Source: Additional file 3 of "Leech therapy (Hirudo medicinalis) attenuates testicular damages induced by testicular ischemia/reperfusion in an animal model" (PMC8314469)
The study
The authors twist the left testis of anaesthetised adult male rats by 720 degrees for 2 h, untwist it for 2 h, and test whether a medicinal leech (Hirudo medicinalis) placed on the scrotum before untwisting affects the testis and sperm. There are three groups: sham-operated, torsion/detorsion (T.D), and torsion/detorsion plus leech (TDL).

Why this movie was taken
It is one of three sperm motility movies, one per group. This one, labelled T.D, is from the torsion/detorsion group without leech. Sperm came from the cut posterior part of the left epididymis, kept in RPMI 1640 medium at 37 °C for 10 min. The methods state phase-contrast microscopy at ×400; no stain or fluorescent marker is described for this test. Single panel, one round field of view. The small particles among the sperm are not identified in the paper. Frame interval, real duration and scale are not given.

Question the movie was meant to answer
How do sperm from this group move, and which are progressively motile (PR), non-progressively motile (NP) or immotile (IM)?

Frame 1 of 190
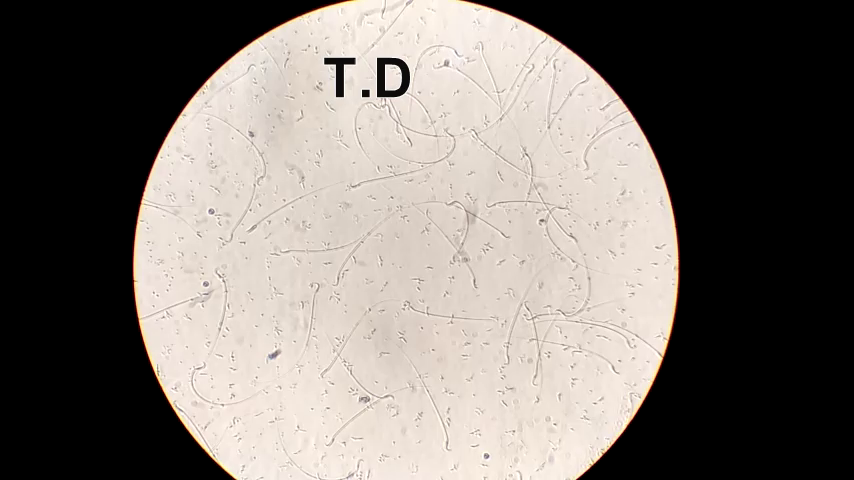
These are mature rat sperm released from the tail end of the epididymis, each with a hooked head, a thicker midpiece and a long tapering tail. In rat sperm generally, dynein motors slide the axoneme's microtubules to bend the tail, using ATP from midpiece mitochondria and from glycolysis along the tail. Sperm are stored nearly quiescent; in medium, bicarbonate and calcium normally raise cAMP and start the beat.

The experiment probes whether that machinery survived 2 h of torsion and 2 h of reperfusion. Epididymal transit takes days, so these cells had probably left the testis before the injury; any deficit would reflect damage to stored sperm or their surroundings, perhaps oxidative attack on membranes and mitochondria, rather than failed sperm production.

Most sperm look structurally intact, with heads attached and tails extended in straight lines or open arcs, and none is clearly coiled. Several overlap, which could hinder swimming. At the left edge, a tail enters the field and thins toward a smeared patch; that patch is probably out-of-focus material beside the tail, and the cell's head probably lies outside the field. A bent tail can be a beating wave or a frozen curve, so PR, NP and IM cannot yet be assigned. The abundant small particles are unidentified, but could reveal drift of the fluid.

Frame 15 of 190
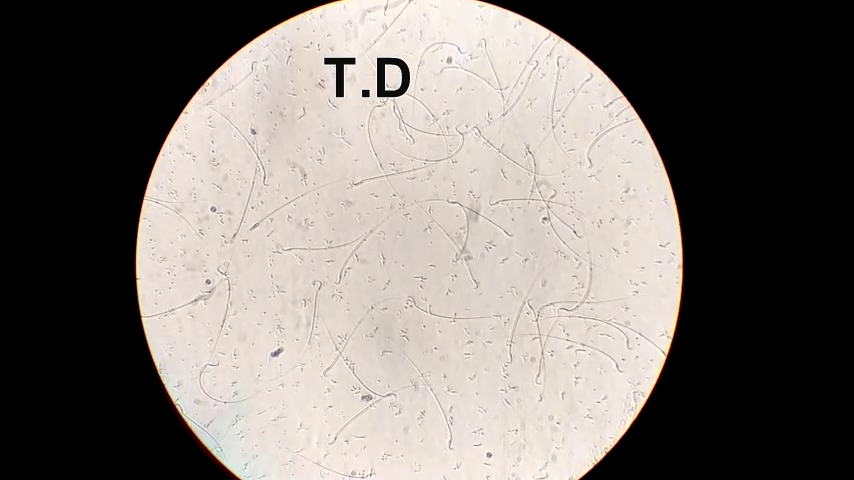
More than half of the sperm are already bending their tails, but none clearly swims away over this interval. Roughly 25 cells flex, and many of them do so repeatedly and rapidly, whereas fewer than twenty hold one shape. Toward the right, one sperm swings its hooked head up beside a crossing neighbour, blurred at first and then sharp, probably by tilting through the focal plane. The curled sperm at the lower left slowly tightens its front, and the looped sperm near the top changes curvature; their heads shift by only a small fraction of a tail length. Axonemal dynein is evidently still working in these cells, yet the bends give little net thrust so far. Low ATP or damaged membranes could explain this, as could tangling or adhesion to the glass.

The motionless sperm keep both shape and place among the particles, and are immotile so far. The particles hold their pattern and shift only with the field edge, so flow is not carrying the cells. The smeared patch at the left edge stays put while the tail beside it flexes, so it is probably not that sperm's head.

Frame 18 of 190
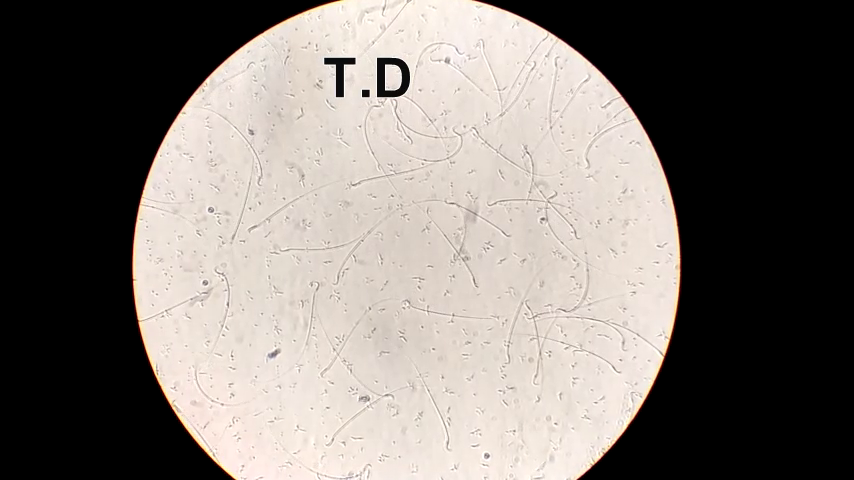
The curled sperm at the lower left releases its sharp front bend. Its hooked head and bent midpiece stay curled at first, then the front of the cell opens upward along the neighbouring tail and the head is no longer distinct, probably because it overlaps that tail or tilts out of focus. The rest of its loop keeps its place among the particles, so the cell pivots without advancing and remains non-progressive. Dynein on the opposite side of the axoneme may be driving a reverse bend. Alternatively, dynein may be letting go while the stiff outer dense fibres, which are thick in rat sperm, spring back. The release takes only a few frames, whereas the front had tightened slowly before it.

A sperm beside the large loop near the top also straightens from an arc, and a tangled cell at the lower right flattens its front bend, again without travelling. Bending therefore persists in many cells at once, while others hold their shape and look immotile. This short interval cannot separate lost energy supply from tethering or tangling.

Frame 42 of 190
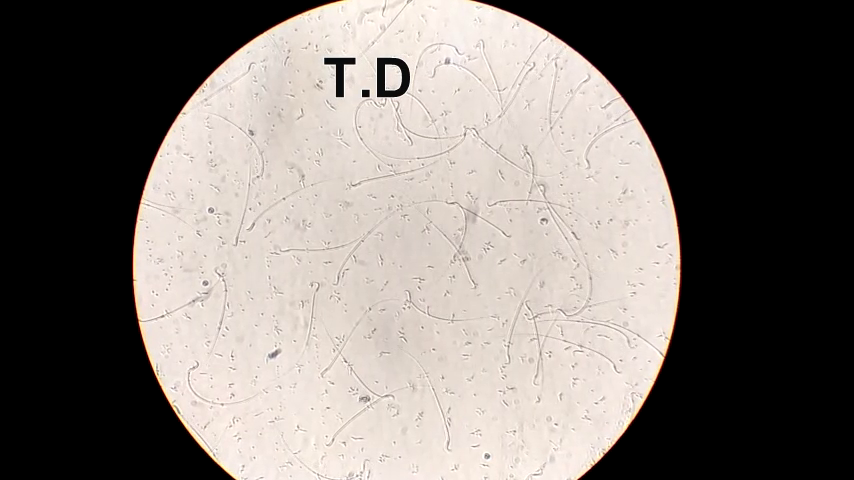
Many sperm keep bending back and forth without clear travel, so their axonemes are actively motile while the cells gain little or no ground. In the crossing pair at the upper left, the lower-headed sperm bows and straightens every few frames while its head end stays almost in place among the particles. Its upper-headed neighbour instead curls its front gradually into a hook. The long sperm beside them also begins to bow and straighten. The front of the sperm at the lower left is distinct and slowly hooking again, and the cell beside the large loop near the top curves once more after straightening.

These reversals favour cycles of dynein-driven bending over a single elastic recoil. The cells evidently still have some usable ATP, but the bends probably do not build into a wave that gives much net thrust, or the cells are tethered. The crossed cells near the centre flex too; a substantial minority of sperm hold their shape throughout.

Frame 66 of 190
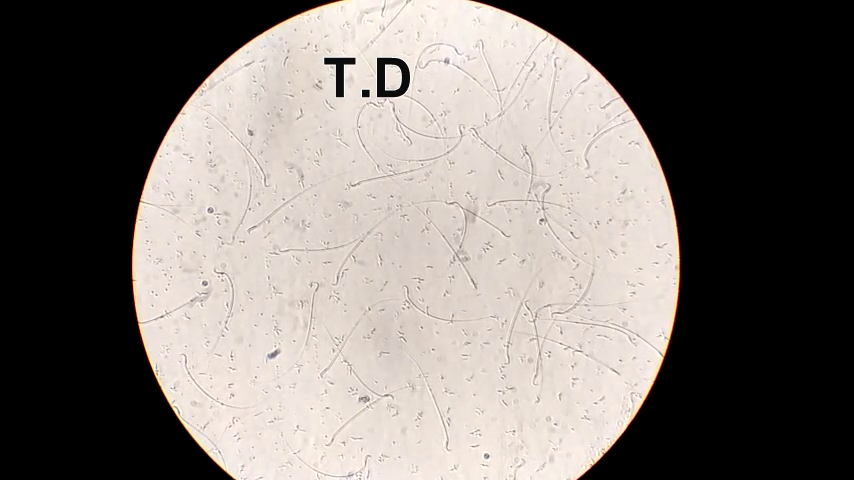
Several sperm run through further bend-and-release cycles in place, which strengthens the non-progressive reading for them. In the crossing pair at the upper left, the upper-headed sperm straightens its front, curls it again and then extends it once more, so its head swings to and fro beside the same particles. Its lower-headed neighbour makes smaller, quicker bends and bows clearly only late. Because the two are out of step, fluid flow or one cell simply dragging the other is unlikely, and each axoneme is probably bending itself.

The lower-left sperm curls tightly again, then reopens its front, repeating its earlier release, and a lower-right sperm flattens its arc. After the release its deepest curve shifts toward the tail tip, so this bend does travel along the tail. A sperm just below the centre, flexing every few frames, has meanwhile slid head-first past a particle cluster by more than a head length since the start. Some strokes therefore do give net thrust, though very little per beat. The movie cannot tell whether low ATP, membrane damage or adhesion limits the rest, and many other sperm still look immotile.

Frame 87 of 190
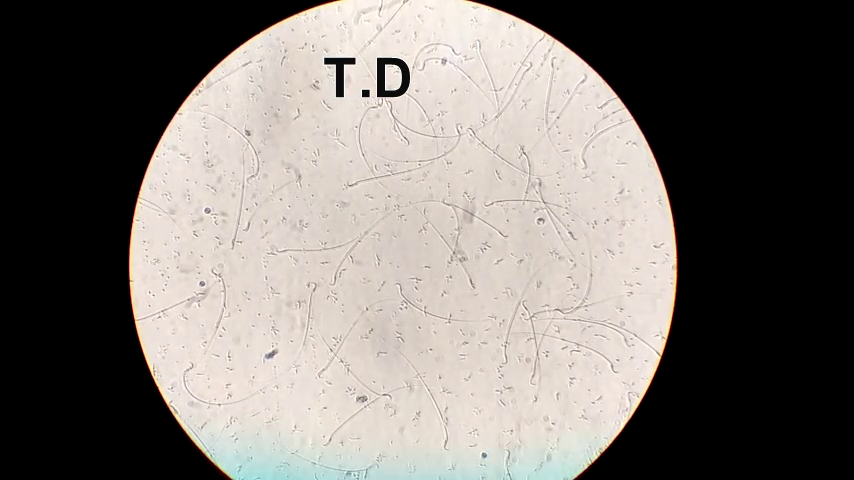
Most bending sperm stay in place, and the long sperm beside the upper-left crossing pair now makes repeated large bends. It throws its nearly straight front into a steep arc, releases it and arches again while its head stays by the same particles. In the pair itself, the upper-headed cell curls its front again and the lower-headed one straightens.

The lower-left sperm gradually hooks its front back into a tight curl. The sperm above it goes from a single arc through a nearly straight shape to a shallow S. Two opposed bends suggest that dynein activity can differ along one tail, so bends may travel in some cells, though weakly. At the lower right, one cell re-curves its front while another opens its hook.

The cell just below the centre keeps sliding slowly head-first, and another sperm gradually advances into view at the bottom edge, so a few cells gain ground very slowly. For the others thrust is probably too weak or too symmetric, or adhesion holds them; the movie cannot tell which. Several sperm near the centre and bottom keep their shape and look immotile.

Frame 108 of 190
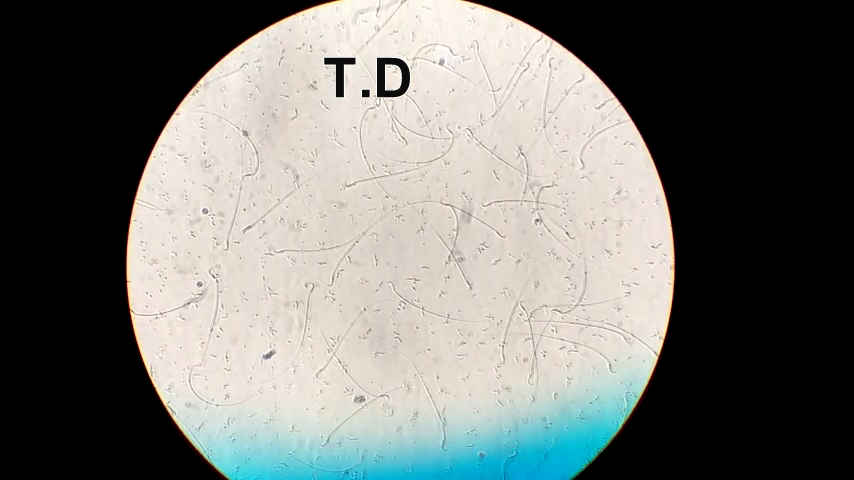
Most bending cells still stay in place, and the sperm at the left edge bends with them. Its tail passes from nearly straight to clearly bowed beside the same particles, so this axoneme is active. The smeared patch at the inner end of the visible tail stays fixed while the tail sweeps beside it; the head itself is probably outside the field and its position cannot be followed.

The long sperm beside the upper-left pair releases its steep arc and straightens, completing a bend-and-release cycle in place. Toward the right, a nearly straight sperm curls its front into a wide hook. In the lower-right tangle, one cell arches its front and then flattens it again within a few frames. The lower-left cell again opens its front toward its neighbour.

Dynein-driven bending thus persists widely, but little travel follows. The cell just below the centre has now crept about two head lengths forward since the start, so its strokes do produce some thrust. Weak bends or adhesion probably limit the others. Several central and lower sperm still look immotile.

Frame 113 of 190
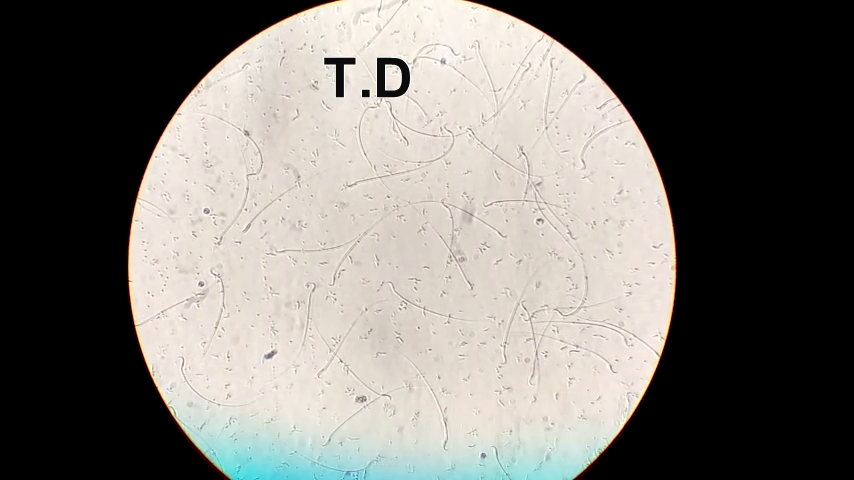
The bending sperm reverse or release their bends within a few frames, yet still do not visibly travel over this short interval. The left-edge sperm straightens its bowed tail in place, completing a cycle. Beside the upper-left pair, the long sperm begins to bow again, and the pair's lower-headed cell bends from nearly straight, swinging its head only a short way.

The lower-left sperm turns its front away from its neighbour's tail, and its hooked head is distinct again; the two were therefore overlapping rather than firmly stuck together, which weakens tangling as the explanation for that cell. Toward the right, the wide hook opens into a gently curved front. In the lower-right tangle, one front arches briefly and then lowers.

Such quick reversals suggest that dynein still switches sides. Probably each bend drives too little thrust, or adhesion to the glass absorbs it. Several central and lower cells still look immotile.

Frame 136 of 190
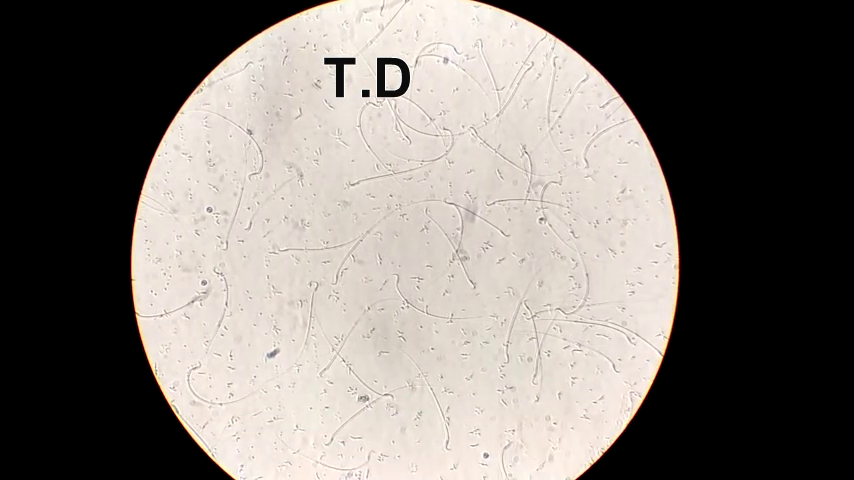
Bending continues at different tempos in different cells, most of them without travel. The lower-left sperm steadily winds its open front into a tight hook across the whole interval, much slower than its earlier releases. That asymmetry suggests dynein builds the bend gradually, then a faster reverse stroke or elastic recoil of the outer dense fibres opens it.

The left-edge sperm instead bows and straightens roughly every dozen frames. The long sperm beside the upper-left pair also hooks, straightens and hooks again, while the pair's lower-headed cell swings back and forth. Toward the right, the front that had opened curls into a hook again.

A central sperm flexes its front between steep and nearly straight, and one at the bottom edge develops a hook. These cells still appear to have usable ATP, and dynein is switching in them. A few cells also creep: the one just below the centre, one beside a round particle near the top and one rising from the bottom edge have all moved head-first past fixed particles since the start. Other central and lower cells hold their shape.

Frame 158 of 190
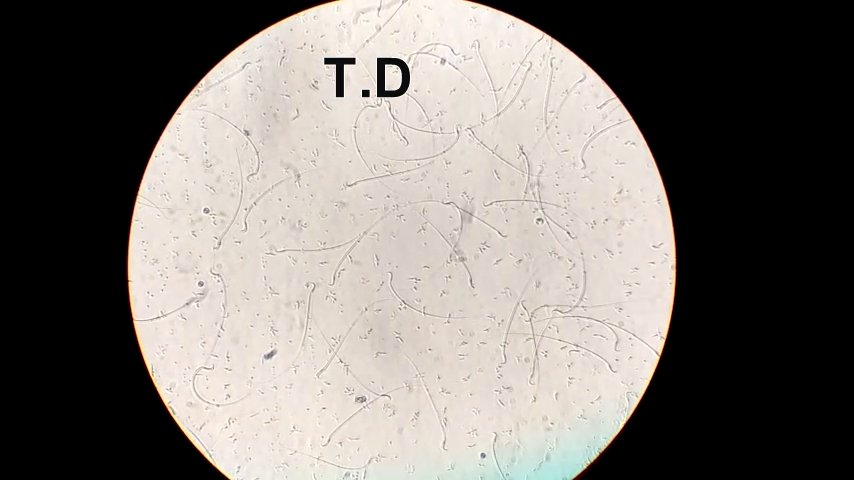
The lower-left sperm winds its front further until the head folds inward, so one slow bend is still building while other cells complete several cycles. The winding slows toward the end but does not stop, so this is the long phase of the cycle it has already repeated rather than a locked hook. Dynein on one side probably builds the curvature until a threshold is reached; low ATP could slow it, but the movie does not test that.

Others cycle at their own pace. The hook toward the right opens within the first few frames, curls again and reopens at the end. The left-edge sperm straightens and gradually bows again. The pair's lower-headed cell bows, one lower-right front curls down, and the bottom-edge sperm straightens its hook. Most keep their positions among the particles, but the cell just below the centre, the hooked cell toward the right and a few others continue to inch forward head-first, so weak thrust is being made. Several central and lower sperm hold their shape and look immotile. The tint entering below is probably a lighting effect, not a stain.

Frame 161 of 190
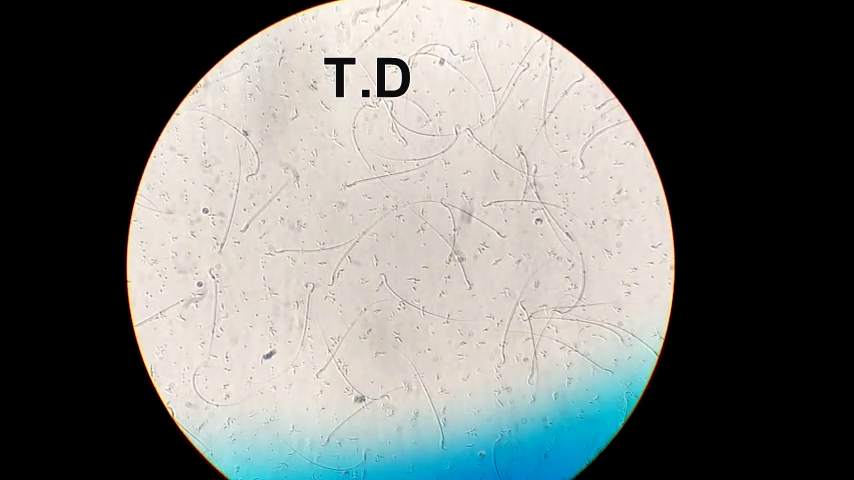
Several sperm release their curves without visible travel. The left-edge sperm, the long cell beside the upper-left pair and the pair's lower-headed cell all straighten, and the S-shaped cell below them flattens. Each straightens over several successive frames rather than in one jump, and each normally cycles at its own tempo, so their agreement here is probably coincidence rather than a shared stimulus.

The lower-left sperm's tight hook begins to open toward its neighbour in the last frame. This abrupt turn after a long winding repeats its earlier cycles, so its dynein was active on one side only temporarily and a calcium-locked hook is unlikely. At the bottom edge, a sperm curls its front upward again, while two lower-right fronts lose their hooks.

The spreading tint crosses cells and particles without displacing them, and distant cells straighten outside it, so it is probably optical rather than a stimulus. Several other sperm still look immotile.

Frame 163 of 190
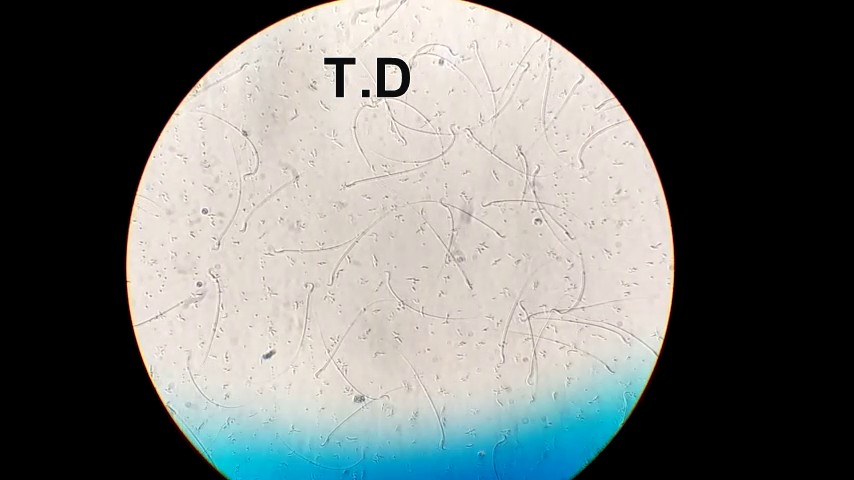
The lower-left sperm completes its unbending over a few frames, far faster than it wound in, as in its earlier cycles. Its front still curves toward the neighbour's tail at first, then opens outward and separates from it, while the deepest curve shifts back along the tail instead of simply vanishing. Dynein on the opposite side probably drives this, helped by recoil of the stiff outer dense fibres, and the bend is passed tailward. The separation also argues again that the two cells are not stuck together.

The sperm above it bends its nearly straight tail into a bow that deepens steadily, with its head end nearly fixed. In the upper-left pair, the lower-headed cell bows too, and the long sperm beside them begins to curve, so bending resumes after the shared straightening. A cell near the centre steepens its front slightly. None visibly gains ground in these two steps.

The tint shifts without any matching response from the cells, which supports an optical origin. Many other sperm barely change shape.

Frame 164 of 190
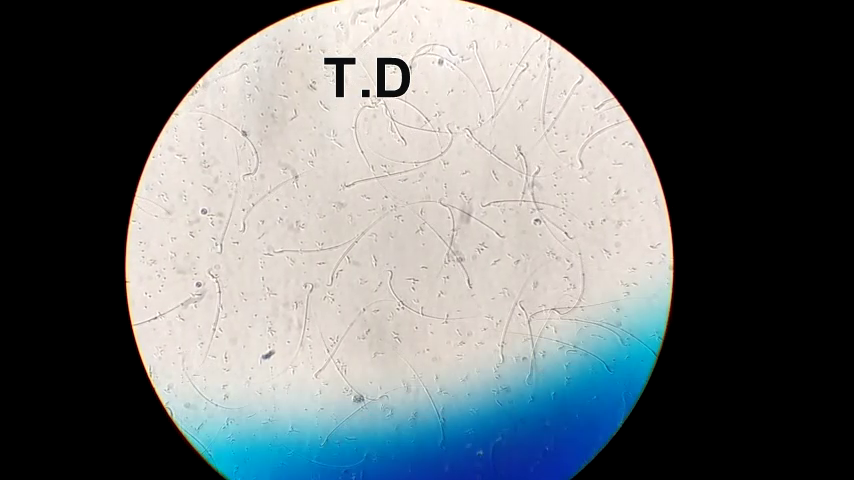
Local bending continues over this single frame step without travel, so the active cells remain non-progressive. In the upper-left pair, the lower-headed sperm partly releases its bow and its head swings a short way, while a central sperm curves its nearly straight front. At the lower right, one front in the tangle shifts enough for its head to overlap the neighbouring tail and become hard to see. The other head beside it stays put, so the first cell is probably bending itself rather than being carried along. These small changes fit continuing dynein activity with little net thrust, but one step cannot separate weak bend propagation from adhesion.

The tint spreads across the lower-right sperm without displacing them or visibly changing their bending together, again favouring an optical origin. Many other cells hold their shape and position; apparent stillness over one step adds little evidence that they are immotile.

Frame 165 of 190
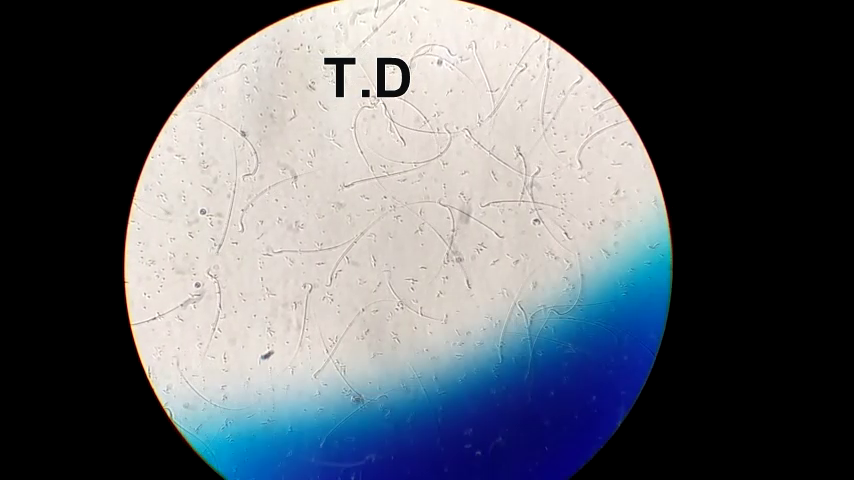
The sperm show modest new movement over this step and none visibly gains ground. The lower-left sperm continues to open its front outward, completing its release. In a sperm just below the centre, the hooked head becomes hard to see and the tail loses definition, although the front lies clear of the tint. The front may be tilting out of focus as dynein bends it, but one step cannot show a stroke. The upper-left pair keeps nearly the same curves and positions among the particles.

In the lower-right tangle, the cells still visible hold almost the same S-shaped and straight forms as the tint deepens over them. Some heads there and at the bottom edge disappear from view, but this is lost contrast rather than movement or damage, so those cells can no longer be scored. With no coordinated response from the sperm, the tint still looks optical.

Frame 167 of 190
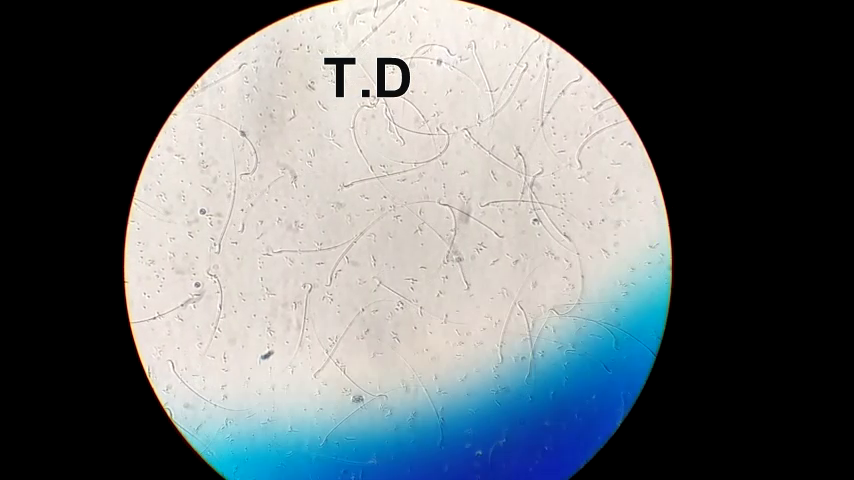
Several sperm resume bending without visible travel over these two steps. Just below the centre, the sperm whose head had become hard to see shows its hook clearly again, and its curved front straightens. That supports a head that tilted or moved out of focus and has now returned, probably through dynein-driven bending. Near the upper right, a nearly straight sperm bows its front while its head stays in place, so these two cells change curvature in opposite senses and flow is an unlikely cause. The cell below the centre is one of the fast beaters, which reverse within a few frames, so a clear change in one step is expected of it.

As the tint retreats, the lower-right and bottom-edge sperm show intact heads and tails again. One lower-right head lies where it was before, confirming that contrast, rather than the cells, had been lost. Many other sperm keep their shape and position.

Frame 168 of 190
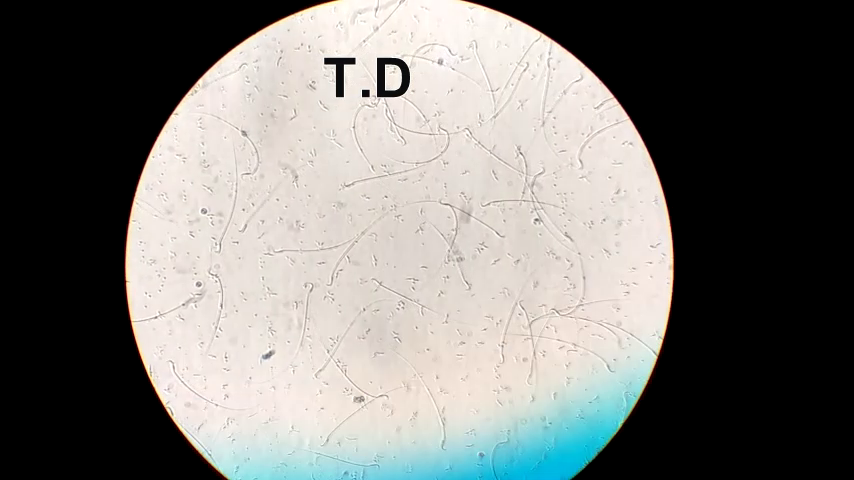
Several sperm release their bends over this step without visible travel. At the upper left, the long sperm straightens its bowed tail while its head stays at the same place among the particles. Near the upper right, another goes from a curved to a nearly straight form, and the cell just below the centre flattens a little further. One bottom-edge sperm instead bows more deeply, so the cells do not all respond the same way. Dynein is probably letting go or switching sides in each axoneme, with elastic recoil helping the tails to straighten. The tint retreats abruptly, but cells far from it keep their own rhythms, so it is not driving them.

In the lower-right tangle, the uncovered sperm keep their heads and main curves almost where they were. Their clearer tails reflect restored contrast, not renewed motility, and one step cannot establish that they are immotile.

